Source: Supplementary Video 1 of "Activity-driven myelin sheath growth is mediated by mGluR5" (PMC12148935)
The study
The authors use drugs, mutants, calcium imaging and light stimulation of neurons in living zebrafish larvae to test whether the glutamate receptor mGluR5 plays a part in how oligodendrocytes make myelin.

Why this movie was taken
It is the raw-data recording from a wild-type larva given only the vehicle (DMSO), the control for animals given the mGluR5 agonist CHPG and for mutants lacking both mGluR5 genes. Larvae (about 3 days old by the text) carry mbp:memGCaMP7s, a membrane-tethered calcium sensor in myelinating oligodendrocytes, brighter when calcium rises. The text says the sodium channel blocker tricaine was also present in the drug experiments, to reduce network activity. Myelin in the dorsal spinal cord was imaged as stacks of ten planes at about 1 stack per second. Single panel; the colours look like an intensity scale (dark/purple low, yellow high), not separate markers. The 101 frames seem to be a cropped excerpt; no clock or scale bar is printed, and playback spacing is not stated.

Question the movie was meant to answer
Does the calcium signal in myelin change over time in a vehicle-treated wild-type animal, and if so where, how strongly and for how long?

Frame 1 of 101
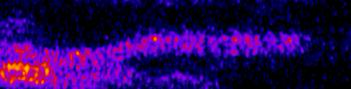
Oligodendrocytes in the larval dorsal spinal cord wrap axons in membrane sheaths, and here the sensor GCaMP7s, tethered to that membrane, reports calcium next to it. One long sheath runs through the field and appears to end where its signal falls to background. A fainter process, probably another sheath, diverges from it, and a short, much brighter stretch lies near the broad end where the profiles overlap.

Calcium can enter sheaths through membrane channels or leave internal stores; mGluR5, a Gq-coupled receptor, would be expected to act through phospholipase C and IP3. In other zebrafish studies, sheath calcium transients last seconds to minutes and are linked to sheath growth or retraction. With only vehicle given, and tricaine probably damping axonal firing, this larva shows what myelin does without added agonist.

At this moment the long sheath has a low to moderate, fairly even signal, with no evident local peak beyond pixel-scale speckle, which is probably noise. The bright stretch could be raised calcium, but more sensor, overlapping membranes or a nearby cell body would look the same in one frame. Only a change over time can separate these, so this frame is best taken as the starting level.

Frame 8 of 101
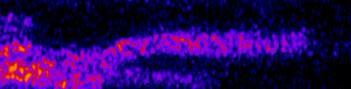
The long sheath starts near its resting calcium, and the membrane between its middle and its end may be just beginning to brighten. Averaged over that stretch, GCaMP7s sits about a tenth above its opening level in frames 6 to 8, while the membrane near the bend stays level. A step this small is barely outside the frame-to-frame noise, and the brighter grains turn up in different places each time, so it must persist before it can be called calcium. The sheath's end also neither advances nor retracts, though a few seconds (if each frame is one stack) would be too short to show growth.

The short bright stretch remains bright throughout, so a brief transient caught at its peak is now less likely. Denser sensor-bearing membrane or overlapping profiles probably explain it, although a sustained calcium elevation remains possible. If a rise is starting in the long sheath, it begins with only vehicle present and probably with axonal firing damped by tricaine.

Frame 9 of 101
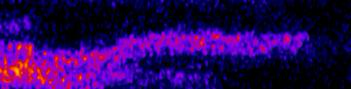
The possible calcium rise in the long sheath holds for another frame, which makes flicker a little less likely. GCaMP7s along the middle of the straight stretch now averages about 15% above its opening level over three frames, with a smaller gain toward the sheath's end, while the membrane just past the bend is unchanged. No single grain carries it: the grains move while the average stays up, as expected if calcium rises slightly along a length of membrane imaged with heavy noise. It should persist or grow if real.

Bright grains rearrange within the short bright stretch while its overall level holds, and the membrane between it and the long sheath is brighter in this frame alone. The faint profile beside the bright stretch shows no clear rise. Both stop abruptly at the same level along the cord, so that shared edge may come from image processing and should not be read as two sheath ends or a calcium boundary.

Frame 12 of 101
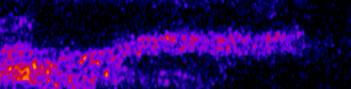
The long sheath's middle and end keep a small, sustained calcium rise, since GCaMP7s there stays raised through frames 10 to 12, about 18% above the start in the middle and about 11% near the end. The membrane just past the bend gains almost nothing, so the change belongs to the outer part of the sheath and is not a brightening of the whole field. Individual grains still appear and vanish within a frame; only the average shows the rise, which is why it is easily missed by eye.

The slight brightening between the short bright stretch and the long sheath fell back, so that was not the start of a transient. The bright stretch looks somewhat dimmer now, but it was stronger two frames ago, so a falling calcium level cannot be claimed. The long sheath's faint end shifts slightly back and forth without a trend, which fits noise at a dim edge and not growth or retraction.

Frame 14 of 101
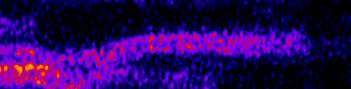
The long sheath's calcium rise continues slowly, reaching about 20% above the start in the middle of the straight stretch and about 15% near its end. A small cluster of brighter grains in the outer half for one frame is only noise on top of this, but the raised average beneath it has now lasted since about frame 6. Such a gradual onset, over several seconds if frames are a second apart, is too slow for the sensor to be the limit, so calcium itself is probably accumulating slowly next to the membrane.

The dimming of the short bright stretch did not continue, so a falling calcium level there is unlikely, and dense or overlapping sensor-bearing membrane remains the better explanation for its brightness. The sheath's faint end wavers without a clear advance. With agonist absent and tricaine probably present, a rise here would be a spontaneous one; the movie does not report whether calcium enters from outside or leaves stores.

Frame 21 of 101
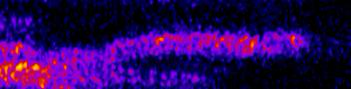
The long sheath now shows a definite calcium transient in its outer part, and the part near its end is climbing fastest. GCaMP7s there moves from about 16% above the start in frames 15 to 17 to about 30% in frames 18 to 21; the middle is up by about 22%, while the membrane just past the bend has not changed. A bright patch of the outer half and a bright spot close to the sheath's end in the current frame lie within this broader rise. Calcium is therefore raised along a length of one sheath and not in a single point-like microdomain.

The short bright stretch and the faint diverging process brighten slightly at about the same time, so a small shared focus change may add to the signal. It cannot explain all of it, because their gain is far smaller and the same sheath stays level near its bend. The sheath's end stays in place.

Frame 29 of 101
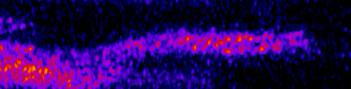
The long sheath's calcium transient peaks near its end at about frames 22 to 24 and then begins to fade there, while the middle of the sheath stays raised. At the peak, GCaMP7s in the end part is about 35% above its opening level; by frames 26 to 29 it is down to about 24%, with the middle at a similar level. Grains come and go, but the averaged signal remains up, so the fading of any one patch is not the end of the event. A peak that leaves the end first suggests that the calcium signal is moving back along the sheath or switching on in sequence.

The membrane just past the bend dims slightly, as do the near part of the sheath and the diverging process in the last few frames. A small shift in tissue or focus could do this as easily as falling calcium, but either would oppose the rise farther out and not create it. The long sheath's end holds its position.

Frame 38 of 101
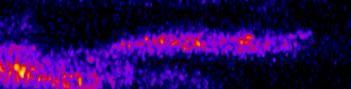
The calcium transient moves back along the long sheath toward the bend. The part near the end has fallen to about 15% above its opening level, while the middle is now strongest, about a third above it in frames 35 to 38, and the membrane just past the bend begins to recover from its dip. The bright grains that recur in the middle in these frames sit on this raised background. The peak passes successive stretches in order, at about frames 22 to 24 near the end, then 27, 33 and 37 farther back, which fits calcium spreading inside the sheath or release recruited along it. Neither mechanism is reported directly.

The part of the long sheath before the bend loses about a third of its signal between frames 27 and 36, while the profile overlapping it gains about a tenth. Opposite changes in neighbours suggest a small shift in focus or position, though a true calcium fall in the near part is possible. The short bright stretch shows no lasting rise, and the sheath's end wavers without evident growth or retraction.

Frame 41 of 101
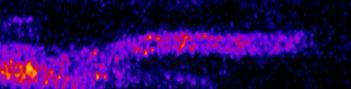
The calcium transient has now reached the stretch of the long sheath just past its bend, where GCaMP7s stands about 17% above its opening level in frames 39 to 41. The middle is still up by nearly 30%, but the end part has come most of the way back, to about 11%. The compact cluster seen in the outer half at frame 38 is gone, as expected where the signal is fading, while the middle of the sheath carries the most bright grains because the peak now lies there. That regional difference was not present at the start, so it cannot be put down only to thicker or better-focused membrane.

The short bright stretch dips in frame 39 and returns to its usual level, so nothing suggests that it shares the event. The near part of the sheath stays dim. The long sheath's end neither grows nor retracts detectably.

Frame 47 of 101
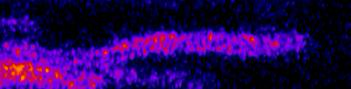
The long sheath's calcium transient is now centred closer to the bend, as the rest of the sheath recovers. GCaMP7s just past the bend holds about 15% above its opening level through frames 42 to 47, the middle has dropped to about 20%, and the end part is nearly back to where it began. The local peak just past the bend falls at about frames 43 to 45, some 20 frames after the peak near the end, so the signal takes roughly 20 seconds to pass along most of the straight stretch if each frame is one second. That is far slower than electrical spread and fits diffusion or regenerative store release in the sheath; which one is a guess.

The short bright stretch dims in frame 44 and recovers by frames 45 and 46, which fits fluctuation around a steady level. The small faint profile beside it fades and partly returns, but it lies near background, so this cannot be read as calcium. The long sheath's end shows no net growth or retraction.

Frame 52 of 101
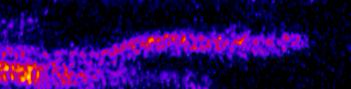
The calcium transient is winding down in the long sheath. GCaMP7s just past the bend slips to about 9% above its opening level, the middle holds near 22%, and the end part, which had almost recovered, sits about 12% up again. This low plateau without a moving peak could be slow clearance of calcium by pumps or weak continued entry, and it is close to what a slight focus change could produce.

The short bright stretch recovers after a weaker frame 48, and its strongest grains lie close together in frames 51 and 52. Its average then is only slightly above its usual level, within earlier swings, so a local rise there is not shown. The near part of the long sheath regains some of the signal it lost before frame 36, which favours a passing shift in focus or position for that loss, although a calcium fall and return would look alike. The sheath's end shows no net growth or retraction.

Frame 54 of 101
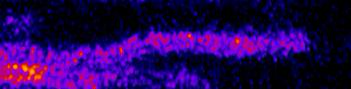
The long sheath keeps a low residue of its calcium transient: GCaMP7s averages about 15% above the opening level in the middle and about 10% near the end, while the stretch just past the bend is back at its starting level in these two frames. A bright grain in the outer half stays at roughly one site but weakens, so it is more likely noise on slightly raised membrane than a separate microdomain.

The short bright stretch did not go on to a transient, so the small rise suspected at frame 52 is now unlikely. Its strongest grains are weaker and more spread out, while the stretch as a whole stays near its usual level. Grains flare just beyond it in frame 53 and are mostly gone one frame later, too briefly to show calcium spreading along the membrane. The sheath's end shows no net growth or retraction.

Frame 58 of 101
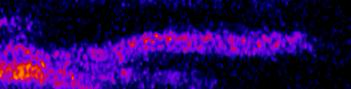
The long sheath's calcium signal lingers slightly above its opening level, about 17% in the middle, 13% near the end and 7% just past the bend, with no peak moving along it. The grain in the outer half breaks up into several weak grains by frame 56 and has no focus now, so it was not a microdomain. The main transient is therefore in its tail; the sheath has taken about twice as long to settle as it took to rise, which fits slow clearance from the narrow cytoplasm of a sheath, though a slight upward drift in focus cannot be excluded.

Bright grains just past the bend change site between frames 55 and 57 without a lasting rise. The short bright stretch is more broken in frame 55 and recovers by frame 56, again returning to its steady level. The faint neighbouring profile and the near part of the long sheath are brighter than they were around frame 35. The long sheath's end shows no net growth or retraction.

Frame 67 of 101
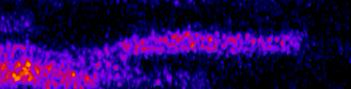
The calcium transient is over near the long sheath's end, where GCaMP7s falls back to or just below its opening level by frames 64 to 67. The middle stays about 15% up and the stretch just past the bend about 10% up, so what remains of the signal lies nearer the bend. Bright grains recur where the sheath bends toward the overlap, but they shift, so they do not mark a separate site of release. Counted from its first hint at about frame 6, the event has lasted some 50 to 60 frames, about a minute if frames are a second apart.

The short bright stretch carries one of its strongest grains in frame 59, but its average does not rise and nothing spreads. The near part of the long sheath, the diverging process and the faint neighbouring profile all dim in the last few frames. A shared change of this kind favours focus or position over calcium. The long sheath's end looks slightly shorter now, within its earlier wavering, so retraction is not shown.

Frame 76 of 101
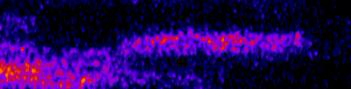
The long sheath appears to begin a second, weaker calcium rise in its outer part. GCaMP7s near the end, slightly below its opening level through frames 68 to 72, climbs to about 5% above it in frames 73 to 76, and the middle goes from about 11% to 20%. The stretch just past the bend dims a little meanwhile, so the whole sheath is not simply coming into better focus. The change is small and only four frames long so far, and it must hold to count as an event.

The strip of membrane alongside the short bright stretch is brighter in frames 73 to 75 and falls in the current frame. That is brief, and the grains move, so local calcium entry or store release there is possible but not shown. Farther along, a compact cluster near the bend in frame 70 is dispersed by frame 71. The sheath's end is back at its usual position from frame 69 onward, so its slight shortening in frame 67 was not retraction.

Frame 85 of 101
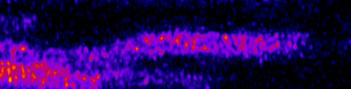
The long sheath holds its second calcium rise, and now the outer half clearly takes part. GCaMP7s is about 15 to 17% above the opening level near the end and about 25% in the middle through frames 77 to 85, up from slightly below it near the end around frame 70. This is roughly half to two-thirds of the first transient, and the parts peak nearly together, at about frames 80 to 85, so no travelling peak can be claimed this time. The stretch just past the bend is below its starting level in frames 77 to 81 and only returns to it by frame 85, despite the bright grains that line up farther along near frame 81.

The rise suspected beside the short bright stretch did not build. The bright stretch itself has no higher average than before, and its grains extend farther toward the overlap in the current frame only. A repeat in the same part of one sheath suggests a favoured site for spontaneous signalling, though a modest focus change along the sheath is harder to exclude for a rise of this size. The sheath's end shows no net growth or retraction.

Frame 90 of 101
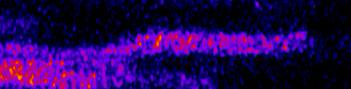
The long sheath's second calcium rise fades near its end while the middle stays raised. GCaMP7s in the end part drops to about 4% above its opening level in frames 87 to 90, the middle holds at about 24%, and the stretch just past the bend edges up to about 6%. That is the same order, end first and bend last, in which the first transient faded, but the gain near the bend is small and the frames few, so spread toward the bend is only suggested. Bright grains just past the bend in frames 89 and 90 lie at shifted sites.

The stronger signal seen along the short bright stretch at frame 85 did not spread. Its brightest grains draw back toward the broad end, which fits flicker on sensor-rich membrane and not a travelling rise. Toward the long sheath's end, a bright grain in frame 86 is gone by the next frame. The edge looks sharper now, without having advanced.

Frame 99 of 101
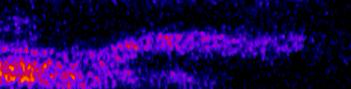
The long sheath loses the rest of its raised calcium signal and goes on to its lowest level of the excerpt. From about frame 90, GCaMP7s in the middle falls from about 24% above the opening level to about 14% below it, and the end part to about 20% below, within ten frames. The stretch just past the bend drops less. Calcium clearance can account for the return to the opening level. The further fall could mean that the sheath was already slightly raised at the start, or that its outer part is drifting out of focus. The diverging process and short bright stretch do not fall with it, so bleaching of the sensor is not the main cause.

The short bright stretch reaches a sharp peak at its broad end in frame 97, lost by the current frame without spreading. The long sheath's end holds its place. In this vehicle-treated larva one sheath has thus gone through a clear, weak transient and a smaller repeat and then quietened; the recording cannot show whether mGluR5 took part.

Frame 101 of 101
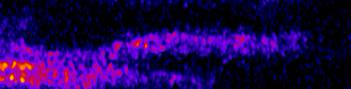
The long sheath ends the excerpt with low calcium, its outer part about 15 to 23% below the opening level and no new rise under way. Just past its bend, one GCaMP7s grain brightens in frame 100 and is gone by frame 101, when others flare nearer the overlap and a small cluster appears in the outer half. With no frames left, that cluster cannot be tested for persistence. The sheath's end holds its place.

The short bright stretch strengthens again at its broad end, with grains in two rows in the last two frames. The rows may be the two walls of a sheath around its axon, which would favour dense membrane over a calcium rise, but noise could also line grains up this way.

Over the whole excerpt, then, this vehicle-treated sheath is not silent: calcium rose by about a third in its outer part, peaked first near the end and later toward the bend, and was followed by a weaker rise after about frame 73. The end did not move, as expected over so short a time. Whether mGluR5 changes such events needs the agonist and mutant comparisons.

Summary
Oligodendrocytes wrap axons in membrane sheaths, and calcium next to that membrane can rise through channels or release from stores. In developing zebrafish, local calcium transients in single sheaths predict whether a sheath elongates or retracts [PMC10767123]. Here membrane-tethered GCaMP7s reports calcium in one long sheath, a fainter diverging process and a short bright stretch. The 101 frames would last about 100 s if each is one stack.

The long sheath produced one clear, weak transient, visible when the noisy grains are averaged along the membrane. Its outer part began to brighten at about frame 6, rose to about a third above its opening level, and peaked near the sheath's end at frames 22 to 24. The peak then passed back toward the bend, reaching the middle at about frames 33 to 37 and the stretch just past the bend, where it was weaker, at about 43 to 45. The end part was back at its opening level by about frame 64. A second, weaker rise followed in the outer half from about frame 73, peaked near frames 80 to 85 and faded after frame 90, when the outer part fell below its opening level. The bright stretch fluctuated without a transient. The sheath's end showed no net growth or retraction, though the excerpt is too short to expect either.

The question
Yes: myelin calcium changes over time in this vehicle-treated larva. The main event covers the outer part of one sheath, reaches about a third above the opening level on the displayed scale, and lasts about 50 to 60 frames, roughly a minute at one stack per second. The authors' own event-detection version of this recording (Supplementary Video 2) marks an event in the same place, starting near frame 6, largest around frame 30 and nearly gone by frame 60. The tissue did not drift, the same sheath stayed level near its bend while the outer part rose, and other profiles changed much less in step with it, so noise, movement or field-wide focus cannot explain the first event. The second rise is less certain: the authors' version marks only a small patch then, and focus is harder to exclude. In the agonist-treated wild-type recording (Supplementary Video 3) a sheath rises far more, to between two and three times its starting level, in about 30 frames. The vehicle-treated mutant recording (Supplementary Videos 5 and 6) also shows a slow event, so in that larva a spontaneous transient did not need mGluR5. These are single excerpts and give no event rate; this movie cannot show whether mGluR5 helped to cause its transient, or what tricaine suppressed.

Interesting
First, the transient peaks near the sheath's end about 20 frames before it peaks just past the bend. Calcium may enter or be released at the end and spread inward, or separate sites may switch on in sequence. Confidence in the order is fairly high, in the mechanism low. Faster imaging with store depletion or channel block would separate them.

Second, as the peak moves inward (frames 27 to 36), the near part of the sheath loses about a third of its signal while the profile overlapping it brightens slightly. This may be a small focus or position shift or a true local fall in calcium; the former is likelier, with moderate confidence. Co-expressing a calcium-insensitive membrane reporter would allow a ratio.

Third, the short bright stretch keeps a much stronger signal than the long sheath throughout. It could be dense or overlapping membrane, or a compartment with higher resting calcium; the former is likelier, with moderate confidence. Calcium chelation should dim only a true elevation.

